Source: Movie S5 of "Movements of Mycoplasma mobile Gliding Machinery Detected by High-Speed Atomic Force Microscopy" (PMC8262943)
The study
M. mobile is a flask-shaped bacterium that glides on solid surfaces. Its machinery has surface proteins and internal chains of particles, thought to be an ATP-driven motor. The authors scan the upper surface of cells fixed to glass with high-speed atomic force microscopy (HS-AFM), to study the particles beneath the membrane.

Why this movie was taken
It is one of a series at different concentrations of sodium azide, an ATPase inhibitor; here 15.4 mM. Strain: gli521 (P476R) mutant, activated for binding, immobilised with poly-L-lysine and glutaraldehyde. There is no fluorescent marker: the image is a height map, brighter meaning higher. The authors interpret the bright spots as the chain particles. Single panel, 200 by 200 nm, 100 by 100 pixels (2 nm per pixel), 330 ms per frame, clock in seconds from 0.00 to 21.45. The cell front is towards the bottom. Tracking movies were bandpass-filtered, drift-corrected and averaged over three consecutive frames; the black margins are probably from drift correction.

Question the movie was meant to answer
With this amount of azide, do individual particles keep or change their positions over time, and if they change, how far, in which direction and how alike are neighbours?

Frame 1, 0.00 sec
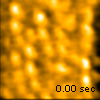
The gliding machinery of *M. mobile* is held beneath the membrane of a fixed-in-place cell, and here its internal motor particles appear as regularly spaced bumps pushing up the upper surface. From other work, large surface proteins, including the leg Gli349 and the crank Gli521, catch sialylated sugars on the substrate, pull and release. Inside, chains of particles containing relatives of F-type ATPase subunits are thought to hydrolyse ATP and pass force through the membrane to those legs. The P476R change in Gli521 favours binding.

In this frame the chains are recognisable but uneven. Several rows run roughly along the cell axis, slanting slightly toward the front, with neighbours within a row about 32 to 36 nm apart, near the repeat of about 30 nm reported for isolated chains. Some particles stand high while others in the same row barely show, probably because of differences in depth or membrane contact rather than missing units. On one flank the surface drops away, perhaps where the cell curves down.

Azide inhibits F-type ATPases, so the test is whether particles still shift when hydrolysis is hampered. One frame gives arrangement only: it cannot show whether the motor is stopped, and glutaraldehyde could itself restrict movement.

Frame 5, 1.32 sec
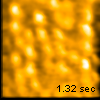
The chains hold their lattice while individual particles change in prominence. Most particles stay within about 1 to 4 nm of where they began, far less than the 32 to 36 nm spacing, with no shared sideways step. That fits a motor slowed by azide: in isolated motor particles this dose cuts ATP turnover to roughly a third without abolishing it (PMC8406192), so few cycles would be expected in 1.3 s. Fixation could look the same.

The clearest event is local: near the flank, the frontmost tall particle of its row sinks steadily to a faint bump, while its neighbour just behind stays high. Two other particles, one farther back in that row and one just inward, become more distinct. The lengthened particle farther inward dims, and its peak shifts about 4 nm toward the flank, perhaps only because one end sank.

Such uncoordinated changes probably reflect altered depth, tilt or membrane contact rather than a stroke passing along the chain, but tip disturbance or residual ATPase activity remain possible. Three-frame averaging could stretch an abrupt drop into this gradual fade.

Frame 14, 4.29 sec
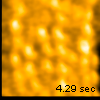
The particles mostly keep their lattice under azide, typically shifting about 3 nm, but two tall rear particles make much larger changes. One near the centre flattens between about 1.4 and 2.3 s, and low relief reappears about 13 nm toward the steep flank, the cell's left if the image is not mirrored. The rear particle of the opposite-flank row does the same between about 3.3 and 4.3 s, ending lower and about 11 nm in the same direction. Either each particle has swung and sunk, or a different part of the structure has become topmost. They change about 1.5 to 2 s apart, so they switch individually rather than in one collective stroke.

In the flank row, the particle that stayed high after its front neighbour sank now drops between about 3.3 and 4.0 s, as the next one back rises and broadens. Their peaks shift about 5 to 8 nm, one rearward and the other inward. This hints at local coupling along a chain, but a single handover could be coincidence.

Several formerly indistinct sites emerge near the expected 30 nm spacing, supporting the view that low particles were hidden rather than missing. Residual ATPase activity could drive these changes, but so could thermal tilting, membrane fluctuation or tip contact.

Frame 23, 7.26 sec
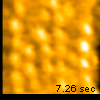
Under azide, the chain particles can sink and recover without leaving the lattice. In the flank row, the two particles that sank earlier both rise again: the frontmost from about 5.3 s, then the one behind it, which fades further before climbing quickly from about 6.3 s. That second particle returns a few nanometres nearer the front, restoring spacings of about 30 to 36 nm. Reversibility argues against lasting damage or detachment.

Front-before-back order in both sinking and recovery strengthens the hint of coupling, though this is only one row. As these particles rise, two outer bumps 15 to 22 nm away fade, so tilting or a local membrane rearrangement may change which part stands highest.

Farther inward, one tall particle broadens and then becomes compact again, shifted about 4 nm, while two central particles dim and two rear ones emerge. The two tall rear particles that flattened earlier do not recover, so a change of state can last several seconds. Without a shared direction, residual ATPase activity, thermal motion and tip contact remain possible causes.

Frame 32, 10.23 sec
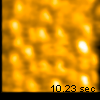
The particles remain mobile under azide, and neighbours toward the cell front now show a partly shared sideways shift. Between about 8.6 and 9.9 s, several front and central particles reappear or broaden roughly 5 to 11 nm away from the steep flank, toward the cell's right if the image is not mirrored. Earlier intervals showed no such grouping. Rows near the opposite flank stay within about 2 to 3 nm, so uncorrected drift alone is unlikely. One intervening particle goes the opposite way: it loses most of its relief and its peak reappears about 7 to 8 nm toward the cell's left.

In the flank row, the second particle back, the later of the two to sink before, drops again after about 9.2 s, while its rear neighbour stays high and the frontmost one rises. Repeated sinking at one site suggests switching between states. But here the front neighbour rises instead of sinking first, so the earlier front-before-back order is not repeated. The outer bumps now persist or emerge without a consistent inverse relation, weakening the simple tilting idea.

The study reports reversible rightward strokes under partial inhibition, about 9 nm across the chain and 2 nm into the cell (sizes also cited in PMC8406192). Residual ATPase-driven movement is therefore plausible, though membrane rearrangement or peaks changing identity could mimic it.

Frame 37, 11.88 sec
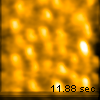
The central and front chains partly reverse the sideways shift seen before 10.2 s, so that shift was not a lasting step. Several of their particles now move about 4 to 7 nm back toward the steep flank, the cell's left if the image is not mirrored. Rows near the opposite flank move only 0 to 3 nm the same way, so residual drift may account for about 2 nm but probably not all of it.

As this happens, the blurred central material resolves by about 11.5 to 11.9 s into two separate low particles, each 30 to 32 nm from its neighbour behind, so the lattice was intact beneath the blur.

In the flank row, the particle that had begun to drop again sinks almost out of view, while its rear neighbour stays highest and the one in front dims slightly, moving about 4 nm forward.

A slow there-and-back movement could reflect residual ATPase strokes and their recovery, but thermal relaxation of the chains or membrane would look similar.

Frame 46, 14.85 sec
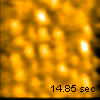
A tall rear particle now switches back to a state it held before. Low and displaced since about 2.3 s, it fades and broadens by about 12.5 s. Then it stands tall again by 13.5 s, about 13 nm toward the cell's right (if the image is not mirrored) and within about 4 nm of where it stood at the start. One particle thus seems to have two positions, high to the right and low to the left, each kept for seconds. The sideways distance resembles the reported stroke of about 9 nm, but that stroke goes into the cell as it goes right, whereas here the particle stands higher on the right.

The central particle two sites ahead of it drifts about 9 nm the same way and about 10 nm forward as it rises, and a neighbour closer to the flank moves about 7 nm mostly after 13.2 s. Several opposite-flank particles stay within about 2 nm, so drift cannot explain this, and one front particle shifts about 5 nm the other way. The staggered timing suggests particles switching individually or in small groups, not one collective stroke. Residual ATPase activity is plausible, though thermal switching or a different part becoming topmost would look similar.

In the flank row, the twice-sunk particle partly re-emerges from about 13.2 to 13.9 s, about 36 nm from its neighbours, and the frontmost one begins to sink after 14.2 s.

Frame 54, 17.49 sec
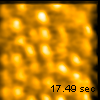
The chain particles keep switching individually under azide, and high relief now passes from the flank row to the row just inside it. Two inner particles about 33 nm apart become prominent; their peaks end 3 to 4 nm nearer the flank, but much of the field moves about 2.5 nm that way, so this is mostly residual drift. The long-standing tall flank particle stays high until about 15.8 s, then sinks almost to background by 17.2 s. The partly recovered site ahead of it and the frontmost flank particle also fade, while the rear one persists. The inner rise starts first, so this is not a simple seesaw; local membrane reshaping could link the rows.

A central rear particle flattens and stretches as its peak moves about 7 to 10 nm toward the cell's left (if not mirrored), opposite to its preceding shift. A particle farther forward rises briefly, then moves about 9 nm the same way after 16.5 s. The tall rear particle that recently switched back stays high and in place. Recovery from residual ATPase strokes is plausible, but thermal relaxation fits too. The extra particles along the front edge were merely uncovered by drift correction.

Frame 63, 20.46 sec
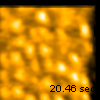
The chains keep switching locally under azide, and relief now returns to the two ends of the flank row while its middle stays low. The frontmost flank particle re-emerges between about 17.8 and 18.5 s, another reversible sinking. The rear one moves about 6 nm inward at about the same time, then rises sharply by 19.1 s and only partly subsides. In the row just inside, one tall particle dims to a blur by 19.1 s and recovers by 20.5 s, while its front neighbour stays high. A central rear particle flattens and lengthens.

Near the flank, peaks end about 4 to 7 nm toward the cell's right (if not mirrored), central ones 0 to 4 nm and opposite-flank ones 0 to 2 nm. The direction matches the reported strokes, so residual ATPase activity is plausible. Because the shift grows toward the sloping edge, a change in membrane curvature or scan distortion may contribute. Particles thus fluctuate around an intact lattice, without a coordinated stroke.

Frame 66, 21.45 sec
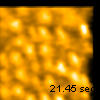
Most chain particles hold their lattice sites over this last second, and a few shift or change height individually. The tall rear particle dims and broadens, mostly after 20.8 s, as its peak moves about 6 nm toward the cell's left (if not mirrored), toward the site it occupied while low. A front central particle drifts about 5 nm the same way, while most others stay within about 2 nm, so whole-field drift cannot explain both. Meanwhile, a central rear particle that had flattened becomes compact again, the rear flank particle rises further, and the frontmost flank particle and another bump ahead of it lose height.

Across 21 s the lattice survives but the particles do not all return to where they began. Some excursions of about 4 to 13 nm reverse, sometimes partly shared by neighbours but never by the whole array. Two particles that lost height, the rear one of the opposite-flank row and one in the next row inward, remain low and about 11 to 15 nm toward the cell's left. Partial azide inhibition, leaving occasional ATPase-driven strokes and slow or missing recoveries, would fit. Thermal or membrane fluctuations would too, and this movie alone cannot separate them.

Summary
*M. mobile* glides on surface leg proteins thought to be driven by internal chains of ATPase-related particles. In this immobilised cell, those particles raise the upper surface in rows, about 30 to 36 nm apart. Under 15.4 mM azide the lattice persisted for 21 s, while individual particles changed height and sometimes position.

In the flank row, the two front particles sank by about 4 to 4.6 s and rose again from about 5.3 s; the second sank again after 9.2 s and partly returned by 13.9 s. A tall rear particle dropped by 2.3 s, reappeared low about 13 nm toward the cell's left (if not mirrored), switched back by 13.5 s and began to leave again after 20.8 s. Two others made similar drops at 3.3 to 4.3 s and 8.6 to 10.2 s and did not return. Several front and central peaks moved 5 to 11 nm to the cell's right between 8.6 and 9.9 s, and several partly returned by 11.9 s. By 17.2 s, high relief had passed to the row inside the flank row; it partly returned to the flank row's ends by 19.1 s. Azide at this dose slows the isolated ATPase to about a third without stopping it (PMC8406192), so residual activity may contribute, but thermal motion, membrane reshaping or tip contact could too.

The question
Partly answered. Over about 1 s a typical particle peak shifts only about 2 nm; by the end the tracked sites lie about 5 nm from their start, still far below the spacing. A minority make excursions of about 4 to 13 nm; some reverse, best seen in the rear particle at 0.00, 11.88 and 14.85 s, and two do not. There is no overall preferred side: quick sideways shifts above 5 nm go to the cell's right and left about equally often, although small groups shared a rightward shift before 10.23 s and a return by 11.88 s. Over the whole movie adjacent particles moved no more alike than distant ones, so switching is mainly individual.

This movie cannot by itself show whether azide reduced movement. In the companion recordings the typical 1 s shift was about 3 nm without azide, about 2 nm here and at 76.5 mM, and about 1.7 nm at 765 mM. That fits slowing by azide, but these are single cells, the azide-free movie used a faster frame rate, and the order is not strictly graded. Peak shifts may also reflect a different part becoming topmost.

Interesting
1. The front flank particles sank and recovered in front-before-back order (0 to 7.26 s). Neighbours in a chain could be mechanically coupled. Low confidence: it happened once, and when the second particle sank again after 9.2 s the front one rose. Test by cross-correlating neighbour heights across many cells, with scan direction reversed to exclude tip effects.

2. Most particles near the steep flank and centre moved more than those near the opposite flank, where several stayed within 1 to 2 nm, apart from one rear particle that shifted about 11 nm. Motor activity, fixation or membrane curvature may vary across the cell. The difference is fairly clear here, its cause uncertain. Test by mapping movement against local slope, with and without ATP, in cells at several orientations.

3. One rear particle behaved like a two-position switch, high to the cell's right and low to the left, about 13 nm apart and held for up to about 10 s (0 to 20.8 s). This could be a slowed motor cycle. But the reported stroke goes inward as it goes right, the opposite pairing, so a different part of the structure or membrane may simply become topmost. Moderate confidence in the switch, low in its cause. Test with dwell times at several ATP and azide levels, unaveraged and faster: ATPase-driven switching should lengthen with azide, thermal switching should not.

